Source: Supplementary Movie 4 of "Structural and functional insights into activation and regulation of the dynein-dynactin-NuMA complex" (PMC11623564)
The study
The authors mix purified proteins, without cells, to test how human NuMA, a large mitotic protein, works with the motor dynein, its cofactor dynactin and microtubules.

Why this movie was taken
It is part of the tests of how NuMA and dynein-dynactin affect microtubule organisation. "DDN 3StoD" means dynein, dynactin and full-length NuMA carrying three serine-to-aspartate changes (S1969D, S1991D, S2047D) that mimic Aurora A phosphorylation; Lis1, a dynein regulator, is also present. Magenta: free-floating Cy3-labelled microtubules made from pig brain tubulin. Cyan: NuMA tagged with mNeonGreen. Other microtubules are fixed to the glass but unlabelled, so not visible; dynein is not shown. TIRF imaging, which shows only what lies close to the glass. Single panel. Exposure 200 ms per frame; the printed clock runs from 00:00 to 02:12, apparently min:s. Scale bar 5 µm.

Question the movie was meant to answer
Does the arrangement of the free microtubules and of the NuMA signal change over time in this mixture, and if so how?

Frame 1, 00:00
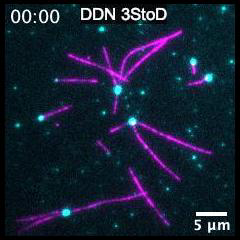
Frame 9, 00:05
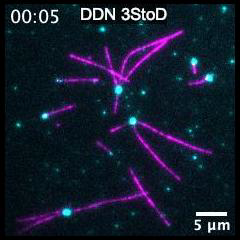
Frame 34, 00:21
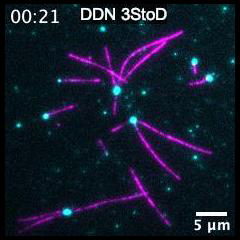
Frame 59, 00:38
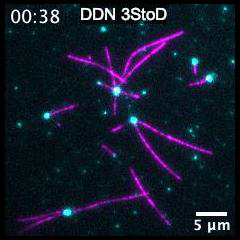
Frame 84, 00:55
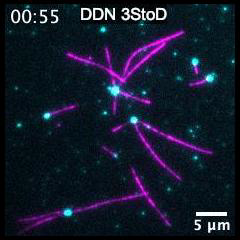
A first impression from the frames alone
Several microtubules share a junction with no bright NuMA, and it behaves as a linked unit. Seen: for over a minute the left and upper-right arms converge at a point with no bright NuMA, while the bright focus sits about 2 µm away. When towing starts, the junction moves with the arms and drags the left arm. A NuMA particle that reaches it around 01:12 leaves no lasting bright spot there. Inference: something dim or unlabelled holds the ends, perhaps dynein-dynactin, a few NuMA molecules or a hidden microtubule. Convergence and NuMA condensation may therefore be separable steps.

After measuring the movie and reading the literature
Microtubule junction moves with a nearby NuMA focus
In one aster, several microtubules meet 2 µm from a bright NuMA cluster at a point with no bright NuMA; that point moves with the cluster and is probably joined to it by dim microtubule, and one microtubule's inner end slides there before being gathered into the cluster.

What could not be tested comes first. Microtubule depth, polarity and dynein are not visible here, and no other movie of the paper shows free labelled microtubules (0 of 3). This is one junction, seen once. The test for a separate microtubule bridge from it to the NuMA focus came out only partly in favour.

Seen: for frames 1-121 several microtubules meet 1.95-2.07 µm from the bright NuMA focus, with NuMA there at 42-57 grey levels against 38-42 on lattice and about 180 for an immobile spot. One NuMA particle runs to the junction by frame 110 and is gone in frame 111, leaving no spot. So that part of the first report holds.

The junction moves with the focus before the tow (correlation 0.88 and 0.90 by two methods). During the tow one method gives near-perfect coupling; the other confirms it only vertically (0.85) and not sideways (-0.23). Between junction and focus there is dim microtubule signal: halfway, it exceeds twice the empty side in 23 of 24 bins, but it stands apart from the neighbouring short arm in only 1 of 24, and in 11 of 24 nearer the focus. I therefore put a microtubule connection at about 0.7, not higher. Dimming towards the focus is usual: it is seen in 3 of 3 arms of the second aster, and the authors explain it as bending out of the TIRF layer.

The left arm behaves differently. Its end pokes past the junction by 1.2 µm at first and 0.4-0.5 µm in the tow, so it slides and is not pinned. After frame 125 it reaches the focus, and a NuMA spot then travels along it and builds up at its end. This fits the source's sequence of coalescence, transport and NuMA accumulation, and suggests but does not prove a minus end. Its earlier lack of bright NuMA is ordinary: in Extended Data Fig. 7d about a third of microtubules carry NuMA 3StoD at an end.

What couples the left arm to the others is untested. A few NuMA molecules, dynein-dynactin (a check gives a precedent without NuMA) or its second crossing with the short arm would each do. Whether convergence and NuMA condensation are separable steps cannot be told from this movie. The nearest paper is the source itself; what is left is a time course of one junction. A dynein label, deeper illumination, or laser cutting of one arm would decide.

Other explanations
1) A dim or unlabelled linker (dynein-dynactin or a few NuMA molecules) holds the left arm's end on the other arms. For: the end stays near J while the aster moves; DD-only panels show dynein at T-junctions. Against: overshoot shrinks, so any link slides; no label to test it. About 0.4 as an addition to the best explanation; about 0.12 as a self-standing junction instead of it.
2) Left arm also bends back to the focus in z. For: tip-J plus J-F is 11.3-12.1 µm against later tip-focus 11.4-11.8. Against: visible length with overshoot is already about 11.5 µm and the turn would be near 90 degrees in under 1 µm. About 0.15.
3) Left arm merely crosses at J. For: it slides; it also crosses the short arm at about (112,72), which runs to the focus and could carry it. Against: left tip follows the focus before the tow (x correlation 0.77), but not frame by frame with J (high-pass 0.02; a check, from the rejected tracker). About 0.25.
4) Fixed hidden surface microtubule as the sole holder. Not visible; J moves with F, so it cannot be a fixed anchor. About 0.05; as a track it is likely and part of the assay.
5) Drift or display artefact: position claims excluded by immobile spots; intensity claims stay limited by saturation and display scaling.

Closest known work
Nearest: PMC11623564 (source, opened): same asters, dimming near the focus explained, gathering by coalescence and transport described. Left as new: one junction followed in time, with its NuMA level, its coupling to the focus, and a left-arm end that slides before it is gathered. PMC11812572 (passages opened): NuMA-capped minus ends carried along another microtubule by dynein/dynactin/Lis1; there the carried end has clear NuMA. PMC3762337 (passages opened): dynein alone crosslinks and slides microtubules, precedent for a link without NuMA; antiparallel pairs and bundles, not asters. PMC10881172 and PMC4764591: abstracts only, dynein-driven clustering in Xenopus extract. PMC13179776, the published version, was unavailable.

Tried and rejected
First junction tracker (red threshold 95) ran onto the focus edge, giving false 0.8 µm separations; threshold 150 used instead. Contour-length test seemed to put the left arm's end at the focus; it ignored the overshoot, and was dropped. Right-arm length was clipped after about frame 121 and not used. Ridge following jumped to the right arm in windows 81-121, so those lengths and the 2.93 µm end-focus value for 114-121 are not used. Bridge green is high in frames 97, 103-104, 106-107 (71-83, median 48), before the particle arrives, so it is not that particle. Focus intensity is saturated and cannot show whether the particle joined. My earlier statement that the bridge is a separate red direction throughout did not survive the transverse test and is withdrawn.

